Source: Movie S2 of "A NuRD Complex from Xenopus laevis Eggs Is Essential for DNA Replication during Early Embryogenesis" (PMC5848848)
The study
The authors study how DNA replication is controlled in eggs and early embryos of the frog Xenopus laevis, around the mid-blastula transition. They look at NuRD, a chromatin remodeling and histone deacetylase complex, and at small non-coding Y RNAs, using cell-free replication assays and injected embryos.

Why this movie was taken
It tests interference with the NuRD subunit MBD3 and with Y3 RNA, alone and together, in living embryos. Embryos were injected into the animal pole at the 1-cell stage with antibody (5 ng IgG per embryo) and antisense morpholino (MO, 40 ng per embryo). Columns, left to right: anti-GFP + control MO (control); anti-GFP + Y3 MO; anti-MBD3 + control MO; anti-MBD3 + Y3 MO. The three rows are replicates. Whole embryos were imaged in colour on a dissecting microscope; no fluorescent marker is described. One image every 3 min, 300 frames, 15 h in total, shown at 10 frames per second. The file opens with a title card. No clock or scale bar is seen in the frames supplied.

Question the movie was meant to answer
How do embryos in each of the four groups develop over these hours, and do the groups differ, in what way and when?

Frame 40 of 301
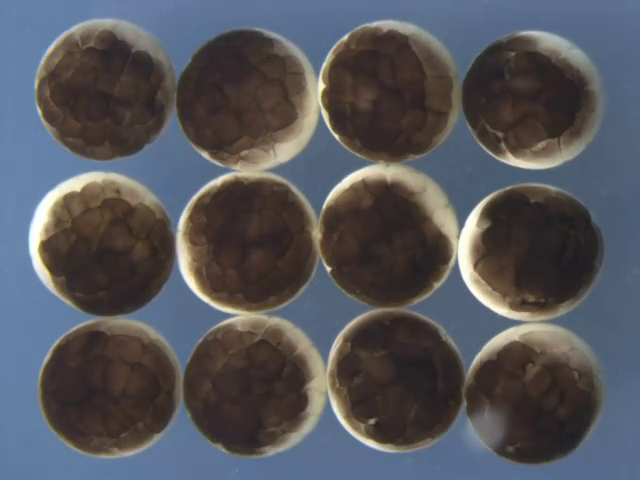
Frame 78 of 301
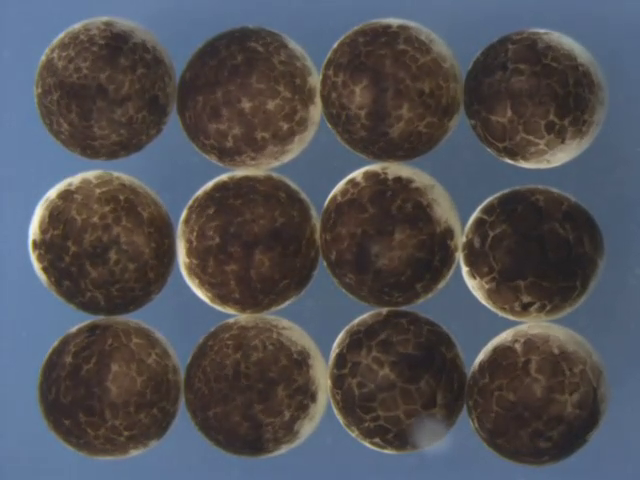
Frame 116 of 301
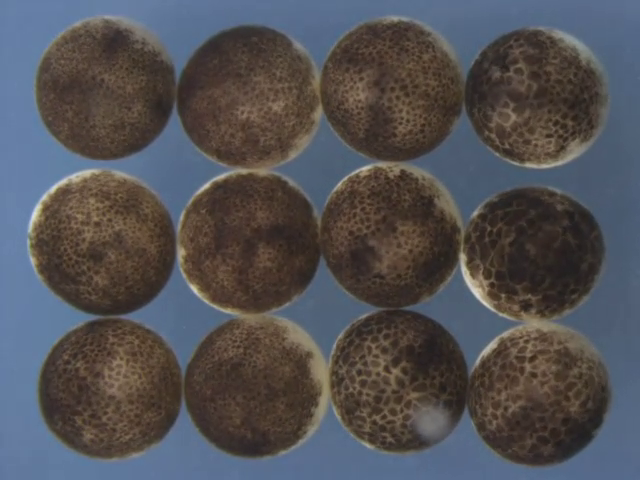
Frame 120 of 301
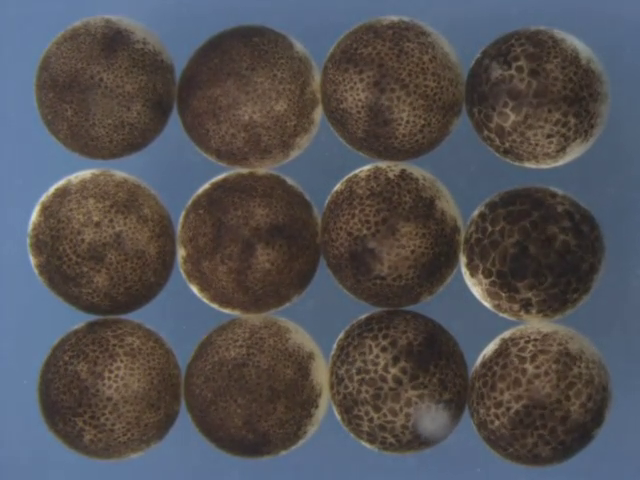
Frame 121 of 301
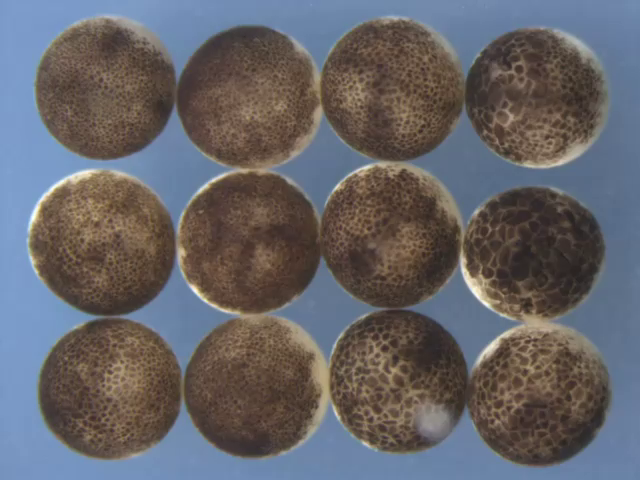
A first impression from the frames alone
Y3 MO appears to worsen cleavage before the MBT, but only when MBD3 is also targeted. Seen: all three double-treated caps become coarser than controls before or around the expected MBT. Only one of three anti-MBD3 caps does, and no Y3 MO cap does. Established: Y RNAs are reported to be dispensable for replication before the MBT, so adding Y3 MO should not change cleavage there. Inference: impaired NuRD may expose an early, normally redundant Y3 role, or the single-group differences may be chance variation in antibody delivery. The listed antibody and MO doses match across columns, so total load alone does not explain it. This bears on whether the Y RNA requirement really switches on at the MBT.

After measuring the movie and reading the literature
Double-treated frog embryos cleave more slowly before MBT
In this one movie, 3 of 3 frog embryos given both an anti-MBD3 antibody and a Y3 RNA blocker had larger cells than the other nine embryos before and around the mid-blastula transition, but the paper already reports this extra effect, and three embryos per group cannot show that loss of Y3 is the cause.

The tests that could establish a Y3 role, rescue and matched antibody delivery in a larger blinded cohort, cannot be done on this movie. The timing test that could have favoured an early Y3 role came out against it: the interval from third to fifth cleavage is 19, 29 and 25 frames in double-treated embryos and 20, 19 and 24 in anti-MBD3 embryos, p = 0.25.

The observation itself is real. In shuffled unlabelled panels, only partly blind because I had seen the embryos, the three double-treated caps ranked as the three coarsest of twelve at frames 69, 78 and 103; one anti-MBD3 embryo ranked fourth each time. Cell areas agree: at frame 103, about 6 h after fertilisation, they are 142, 232 and 188 px² against 83, 123 and 132 for anti-MBD3, and 76-116 for the anti-GFP groups. All nine pairs favour the double group at frames 95, 103 and 129, and eight of nine at 86 and 112. With three embryos a side that is p = 0.05 to 0.10, and 0.1 to 0.2 without the abnormal double embryo in row 2. Against this, an autocorrelation measure shows no difference, and early segmentation at frames 61-78 is mixed and too sparse. The area measure finds the strong effects of other NuRD antibodies in Movie S1 and none in its controls. Lysis starts by frame 148 in three of three double embryos and not before frame 225 in anti-MBD3 embryos.

The source paper already reports this. Its text describes a pre-MBT delay like that of MBD3 inhibition alone but more severe, with faster death. Fig. 7B shows the top row of this movie, Fig. 7D gives lower DNA at 6.5 h with p = 0.07, and the Discussion proposes a brief handover between the pathways around the MBT. Fig. S6 shows no significant effect of Y3 MO with four ineffective NuRD antibodies.

Seen: larger cells and earlier lysis in three embryos. Untested: that loss of Y3 causes it. The authors' handover reading is the most likely (about 55%, inferred). Uneven antibody delivery or egg quality is the main rival (about 30%), since one anti-MBD3 embryo is nearly as coarse and as slow. An early hidden Y3 role is not excluded (about 10%). What remains new is only the per-embryo description, so interest is low.

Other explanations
1. Uneven antibody delivery or egg quality, no specific Y3 part (about 30%). FOR: anti-MBD3 row 3 is nearly as coarse as double rows 1 and 3 (124 vs 115 and 148 px² at frame 112), ranked fourth each time and shows a similar slowing (24 vs 25 frames in double row 3). Double row 2 is abnormal from the third and fourth cleavages, with displaced pigment. Fig. 7D shows anti-MBD3 embryos from about 0.05 to 1.8. AGAINST: DNA medians in the larger sample go the same way, and lysis times do not overlap (3 vs 3).
2. MO toxicity in already weakened embryos, unrelated to Y3 function (about 10%). FOR: MO side effects in Xenopus are reported (PMC5861998, abstract only). AGAINST: 3/3 Y3 MO + anti-GFP embryos keep normal early timing, and Y3 MO with four other antibodies gives no significant DNA loss (Fig. S6). Neither excludes toxicity specific to anti-MBD3 embryos.
3. View, focus or light artefact (under 5%). FOR: double row 2 is dark and tilted and segments poorly; autocorrelation finds no difference. AGAINST: cells are plainly larger in double rows 1 and 3 and the measure passes both checks in Movie S1.

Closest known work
PMC5848848 (opened, the source paper) is the nearest: same embryos, same comparison, same additive effect, read as a handover around the MBT. What is left as new is only descriptive: per-embryo cell sizes and timing, and the near-overlap of one anti-MBD3 embryo.
PMC4726728 (opened, Y RNA review): cites Collart et al. 2011 for Y RNA block arresting development right after the MBT and Y RNA binding chromatin only after the MBT; no NuRD combination. Collart et al. 2011 itself was not opened (not found in the searches).
PMC5861998 (abstract only): MO side effects in X. tropicalis; no Y RNA or NuRD.
PMC4450293 (abstract only): stem-bulge RNAs in C. elegans replication and early embryos; no NuRD.

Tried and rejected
Central-disk watershed count (undercounts small cells) and autocorrelation length (no double/anti-MBD3 difference, confounded). Cell areas at frames 61-78: too few outlined cells; replaced by shuffled ranking. Automatic bleaching onset: it flagged debris at frame 122 on anti-MBD3 row 3, pale surface in Y3 MO embryos and late uninjected controls in Movie S1, and gave frame 164 for double row 2, later than seen by eye; replaced by eye. My first draft's bleaching frames came partly from it and are corrected here. Parameter sweep timed out and was rerun smaller. Motion peaks after about frame 60 were not interpreted; a lighting step falls at frame 121. Circle fits in Movie S1 column 2 were corrected by hand.

